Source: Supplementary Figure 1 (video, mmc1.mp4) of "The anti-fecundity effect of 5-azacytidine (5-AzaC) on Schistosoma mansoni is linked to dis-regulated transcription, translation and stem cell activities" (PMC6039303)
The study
The authors culture adult male and female blood flukes, recovered from mice 7 weeks after infection, with or without the ribonucleoside analogue 5-AzaC, a DNA methyltransferase inhibitor. They examine egg laying, transcripts, protein synthesis and stem cells.

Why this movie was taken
It accompanies the worm viability test. Five worm pairs per well were kept in 1 ml medium in 48-well plates, with 491 µM 5-AzaC or without drug, and assessed at 7 days of culture; movement was also quantified separately with WormAssay software. The movie appears to be plain colour video with no fluorescent marker. Two wells are shown side by side, labelled A (left) and B (right) at the start. One should be control and the other 5-AzaC, but the available text does not say which. No clock or scale bar is visible; frame interval and playback speed are not stated.

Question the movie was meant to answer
What are the viability and behaviour of the worms in each well (body movement, movement of gut contents, attachment to the well), and do the two wells differ?

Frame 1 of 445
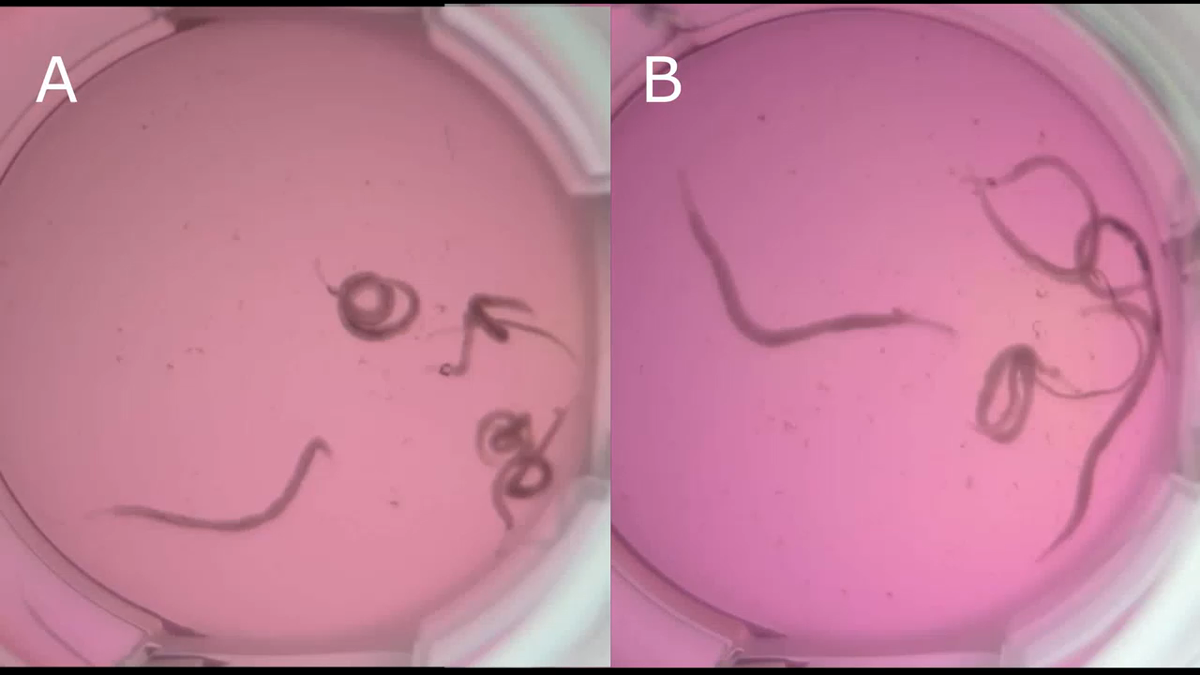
Each well holds adult *Schistosoma mansoni* kept as pairs: a stout, muscular male normally folds his body into a gynaecophoric canal around a longer, thinner female, who depends on him for sexual maturity and egg production. Circular, longitudinal and dorsoventral muscles beneath the tegument bend and shorten the body under nervous control, while oral and ventral suckers grip a vessel wall or, in culture, the plastic. A blind gut, darkened by pigment from digested blood, is churned by muscular activity, so moving contents are a useful sign of life. The experiment asks whether a week of 5-AzaC, which can enter RNA as well as DNA, abolishes these functions.

At the start, the worms in both wells look intact. In A, several are tightly coiled and one lies extended; in B, some lie stretched out and others form open loops or a folded coil. Not every thin projection is a female: A's folded and ringed worms each end in a pale tip beyond a small dark ring, which looks like a head in front of a ventral sucker. Other threads, such as the slender body running from B's folded worm to the wall group, are probably females partly outside the canal, so some pairing may persist. Coiling could be active posture or sustained contraction, so one frame cannot establish motility, gut movement or sucker grip, nor which well received drug. The small specks could be eggs or shed material.

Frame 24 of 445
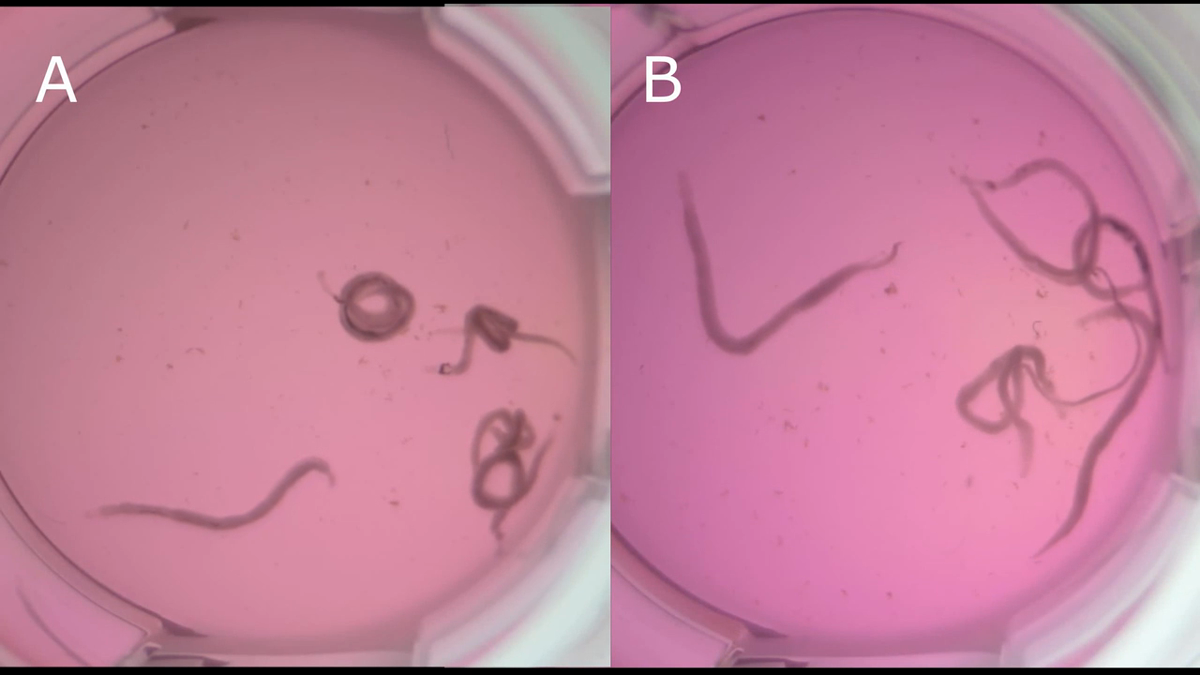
The worms in both wells are alive and contracting their body walls, so the coils of the first frame are not simply fixed, rigid postures. In A, the extended worm deepens its curve into a shallow S, the folded one draws its limbs together, and the ringed worm brings its coils into closer overlap. Near the wall, a loop tilts edge-on and then opens again. In B, the free worm sharpens its mid-body bend and swings its thin end upward, while the folded worm is slow at first and then loosens its coil late in the interval.

Nearby specks barely move, so currents in the medium cannot explain these local shape changes. They probably reflect longitudinal muscle shortening on one side of the body while the other relaxes, implying that neuromuscular control survives. While its limbs fold, A's folded worm keeps its sucker-like ring in exactly the same place, as expected if the ventral sucker holds the plastic. A's extended worm also bends behind a still, pale end. The large worms along B's wall scarcely shift; they may be resting or held by suckers. Gut movement is not clear, and neither well is obviously impaired.

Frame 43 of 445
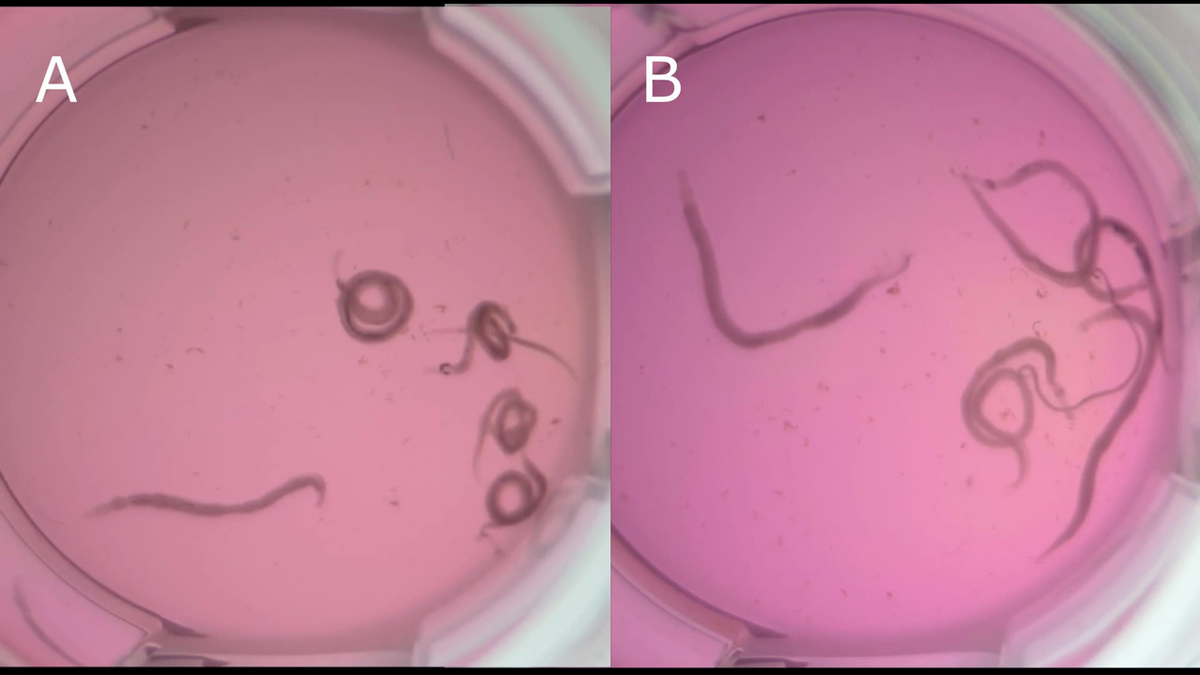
Worms in both wells are reversing bends they made earlier, which points to cycles of contraction and relaxation rather than rigid paralysis. In B, the free worm relaxes its sharp mid-body angle into a broad U while its thin end reaches outward, and the folded worm steadily opens its crossed limbs into a wide ring. The worms along B's wall still barely shift.

In A, the tangle near the wall resolves into two separate coils. The lower one draws in its free end first, folding it against the ring, and the upper one then rounds up and pulls clear. With these separated, A shows five bodies or pairs, matching the five pairs plated. The neighbouring folded worm opens into a small ring around its still, sucker-like end, and the extended worm flattens its S. As the front third of that worm thickens, dark patches inside it bunch toward its still end. Gut contents may be moving, but shortening of the body wall alone could crowd them.

A's worms thus move mostly within compact coils, while B's are more extended. That could reflect higher longitudinal muscle tone in A, a drug effect or simply chance posture.

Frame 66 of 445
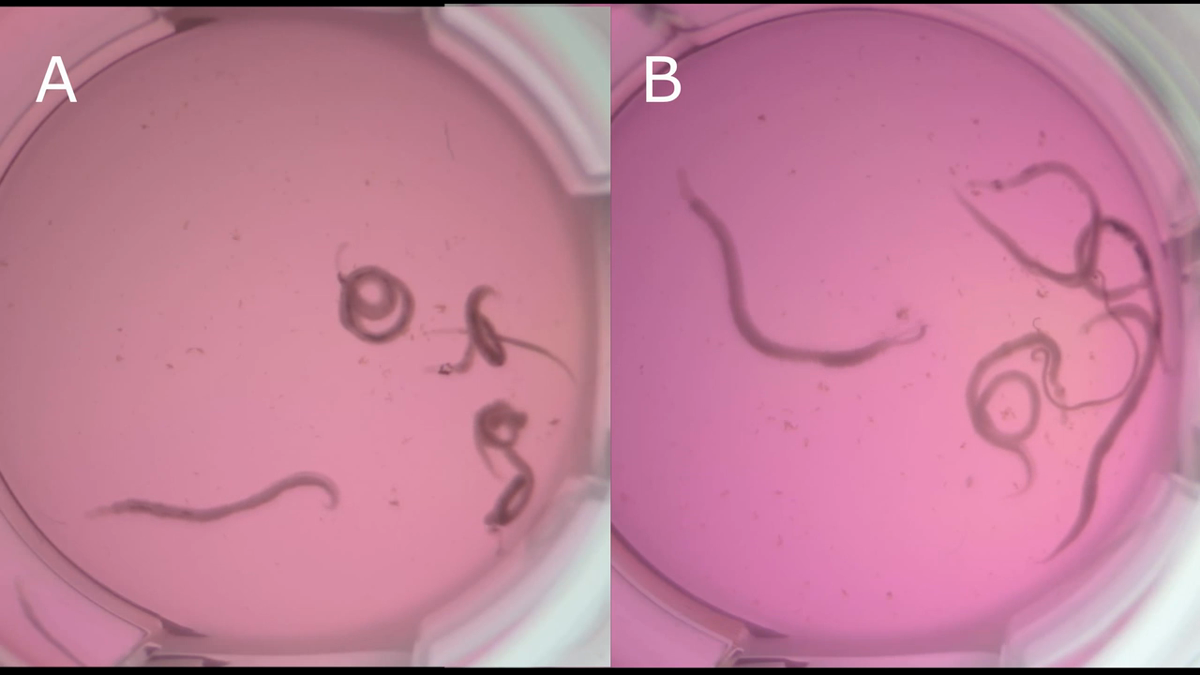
The worms in both wells keep bending locally, with their ends and mid-bodies acting largely independently. In A, the lower wall coil tips edge-on early in the interval and its free end reaches the upper coil, which then folds into a tighter knot. The two now touch or overlap, so they look joined, although their ends were free and separate before contact. The folded worm also turns its ring edge-on and arches one end out, while the extended worm hooks its tip.

In B, the free worm changes slowly, then late in the interval quickly shifts its bend toward the thinner end, probably as longitudinal contraction passes along the body. That end now shows two fine tips, which could be a male's tail and a female's tail protruding beside it. The opposite end carries a pale, narrow neck with a small dark tip and hardly moves, so it is probably the head end, held by the ventral sucker. In other work, untreated males mostly stay attached to the plate by the ventral sucker while the hind tip sweeps (PMC4055629). The folded worm keeps its ring, and the wall worms remain nearly still.

A's tendency to coil persists, but both wells retain coordinated muscle activity.

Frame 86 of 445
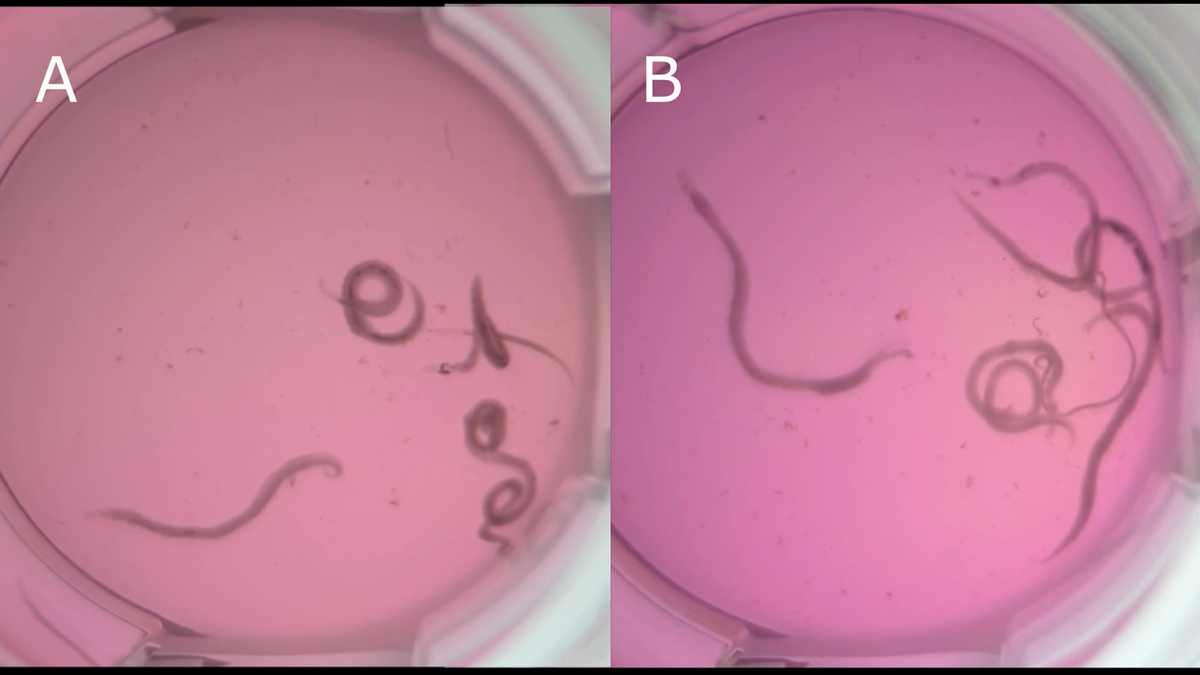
The worms in both wells are still driving bends with their own muscles, and B's free worm now sweeps its probable hind end while its front stays in place. The thin tip moves to a small clump of debris or eggs, keeps its position there, then withdraws late in the interval while the front trunk hardly shifts. The clump stays put, so this is contact without grip, as expected of an end without suckers. B's folded worm gradually swings its free end around against its ring. Along the wall, one worm begins to lift its pale end into a low arch while its neighbours stay nearly still.

In A, the lower knot loosens into a corkscrew whose limb lies against the upper coil, so the two worms look continuous where they touch. The ringed worm slides its coils apart, and the extended worm steepens its S and curls its tip. The folded worm's limbs also shift, but its sucker-like ring does not.

Relaxation within A's coils argues against rigid, sustained contraction, although tight coiling persists there. The fixed front ends in both wells suggest that sucker hold is intact.

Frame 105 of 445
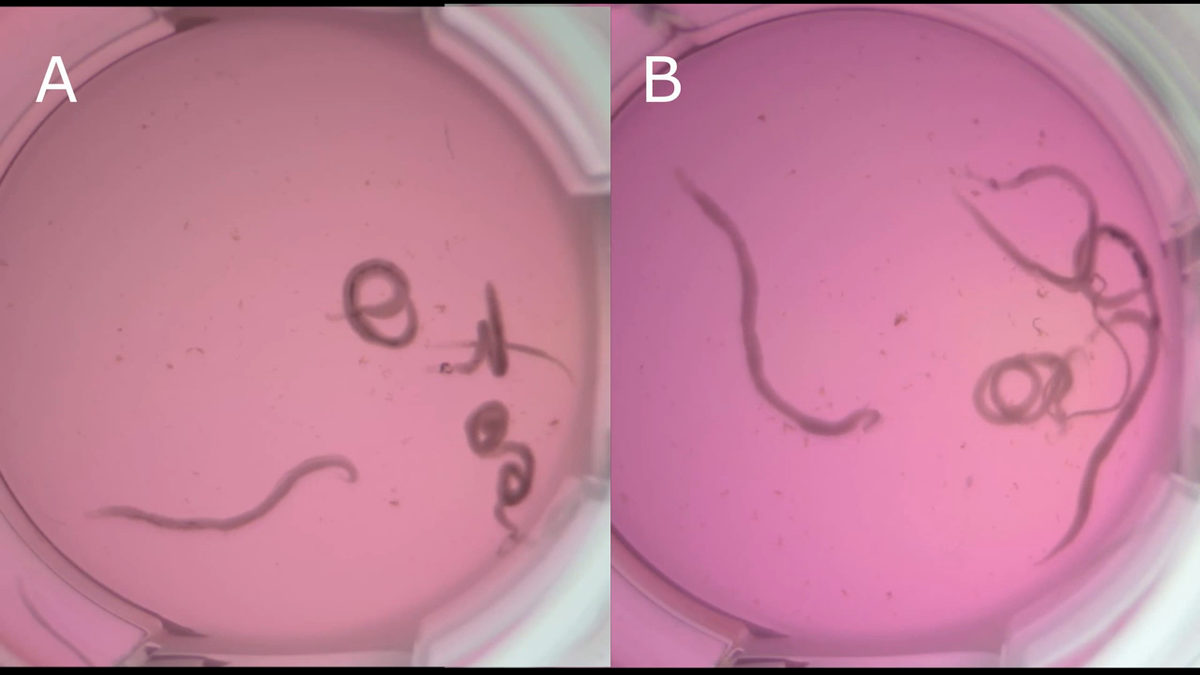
B's free worm follows its sweep with retraction of the thin end, suggesting that its trunk and tip are under separate muscular control. The limb carrying that end first swings away from the debris clump as the trunk's U opens into a shallower curve. The tip then bends back, and once the trunk slows it shortens and thickens into a blunt hook. Longitudinal muscle shortening in a male's tail would explain this, but a female's tail slipping back into the canal could look similar.

B's folded worm draws its coils closer and swings its free end around late in the interval. Along the wall, the lifted pale end curls further over into a clear arch, so that worm is active too.

In A, changes are smaller: the ringed worm's coils slide back over each other, the lower corkscrew tightens again, and the extended worm partly uncurls its tip. That reversal supports cycling muscle tone, but with a more limited range than B's free worm.

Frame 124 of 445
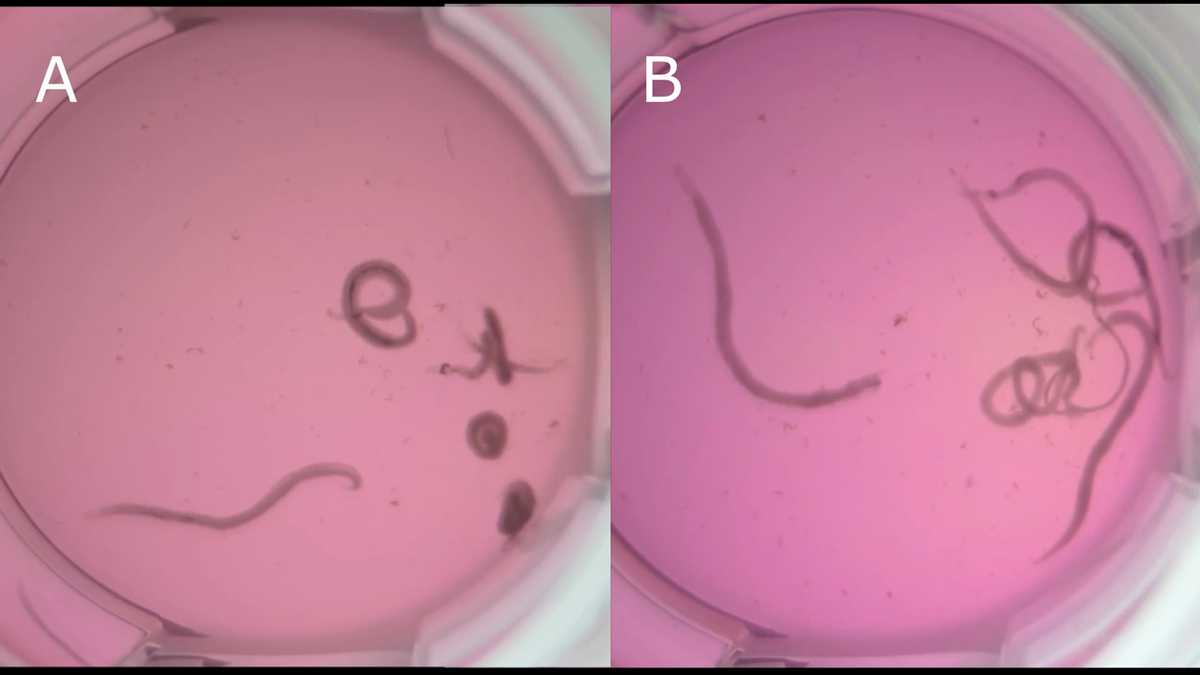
A's worms can shorten quickly and strongly, not just shift slowly within their coils. The lower corkscrew pulls away from the upper knot early in the interval, the contact between them is lost, and it then draws in its free end and rounds into a compact ball. Longitudinal muscle contraction concentrated on one side would produce this. The clean separation shows two worms or pairs that had only been touching. The neighbouring folded worm draws up its raised limb behind a motionless sucker-like end, while the extended and ringed worms change little.

B's free worm keeps its hook while its trunk sweeps sideways, then straightens that end late, so the retraction was reversible. Its folded worm spreads its stacked coils into a looser spiral. Along the wall, the arched end stays raised and a neighbouring tapered end draws in until it meets the tip opposite, so this group is not immobile.

A still favours compact coiling and B extension, but both retain muscle control.

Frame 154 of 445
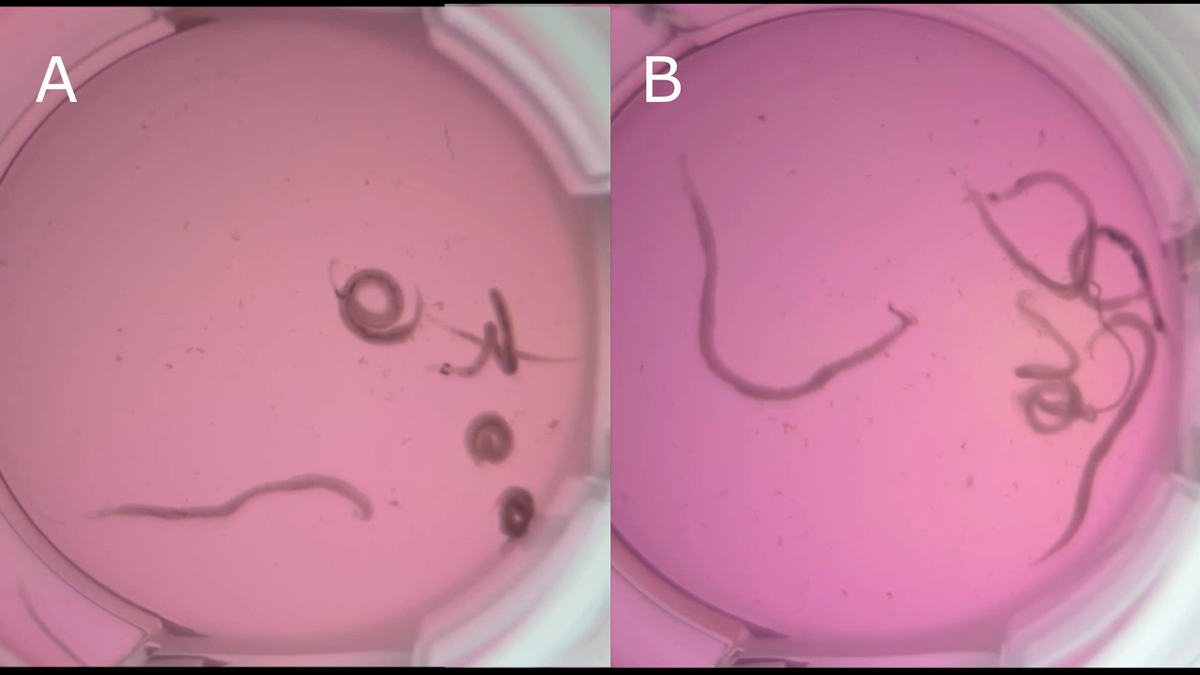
B's free worm sweeps its hind end again. It first pushes a thin tip back out of the blunt end, bent sharply backward, then steadily swings the limb up until the bend meets the debris clump about half-way through. It stays there to the end, and the clump may be nudged slightly. The end now looks forked, which fits a tail beside a protruding female's end, with the debris adding to the outline. Late on, the trunk behind straightens and becomes uneven in thickness, probably from local muscle contraction.

B's folded worm holds its spiral at first, then quickly gathers its coils and extends a free end in an S.

In A, the ringed worm winds into a tight double coil from which its pale head projects beyond a dark, sucker-like spot. This head is moving with the coil, so this worm is not anchored like its folded neighbour. The extended worm alters its bend and uncurls slightly. A's muscles thus still work, but largely tighten coils rather than extend.

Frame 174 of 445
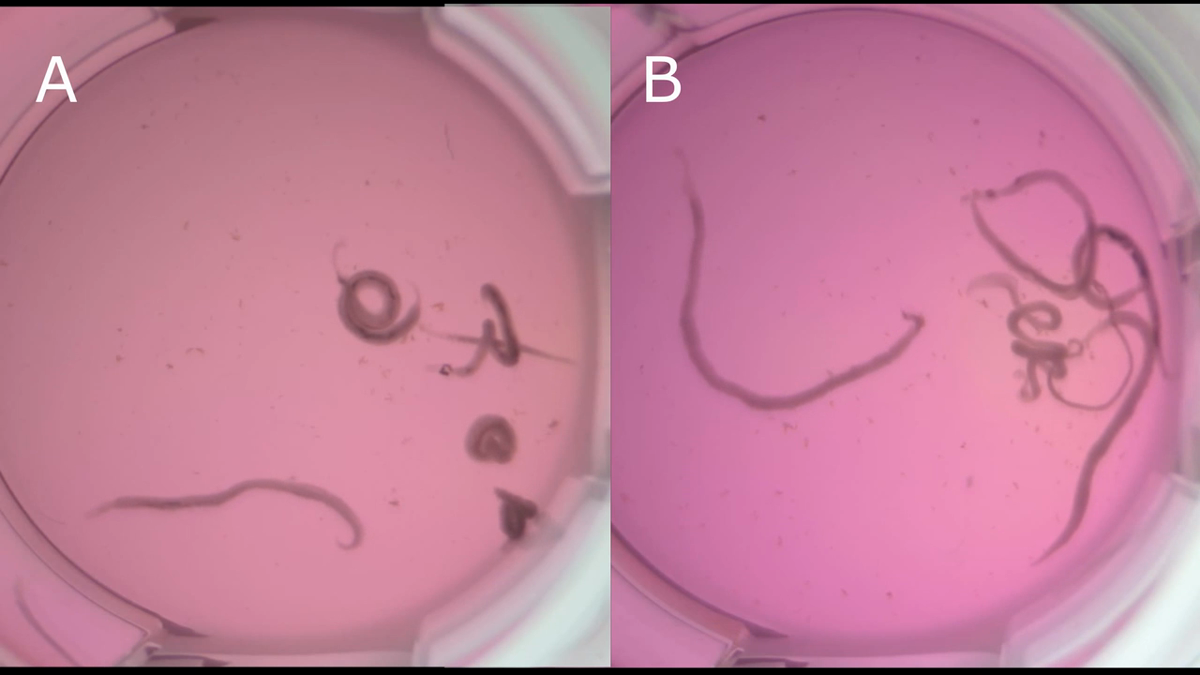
B's folded worm is the most active here, rearranging its bends along its whole length. It first swings its free end outward, while the ring flattens. Late in the interval, the body quickly breaks into a chain of small, tight curls. Several short segments must be shortening on alternate sides, which argues for intact local control of longitudinal muscle. The free end blurs, probably because it lifts off the well floor. A slender body looping between this worm and the wall group now shows more clearly and is probably a female partly out of the canal.

B's free worm slowly evens out its trunk and keeps its hind tip at the debris, then draws the forked tip down into a short hook. The clump seems to shift slightly with it, which contact alone could explain.

In A, the lower compact ball loosens and pushes out an end, so that contraction was reversible. The extended worm curls its tip further. Inside its front half, a dark patch narrower than the body slides toward its still end while the body there keeps its width. Gut contents are therefore probably moving, although a dark female shifting within the canal could look the same. The ringed worm barely changes.

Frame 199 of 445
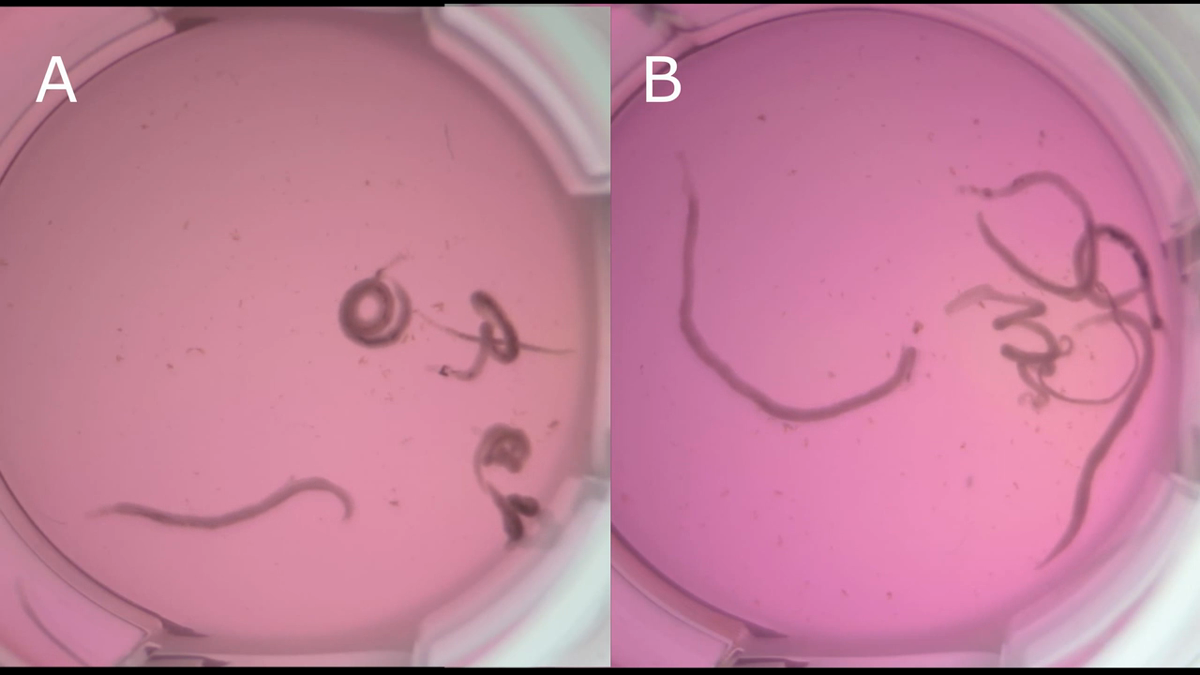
B's free worm ends this sweep with a fast retraction of its hind tip. It first bends its forked tip up beside the debris, then late in the interval pulls the tip in and becomes a short, blunt stump, leaving the clump behind. Longitudinal muscle shortening near that end would explain this, as would a female's tail withdrawing into the canal. The clump's release shows that nothing held it.

B's folded worm holds its curls, then quickly opens the upper ones into a zigzag. Near the wall, a slender end parts from the neighbouring tip it had met, so that loop was not one closed body.

In A, the upper knot uncoils and sends a thin limb down to the lower one, which spreads into a V; the two worms again overlap. The extended worm relaxes its curled tip, while the dark patch inside it slides further toward its still end and then settles. The ringed worm stays coiled. Both wells contain motile worms, and in A gut contents are probably moving too.

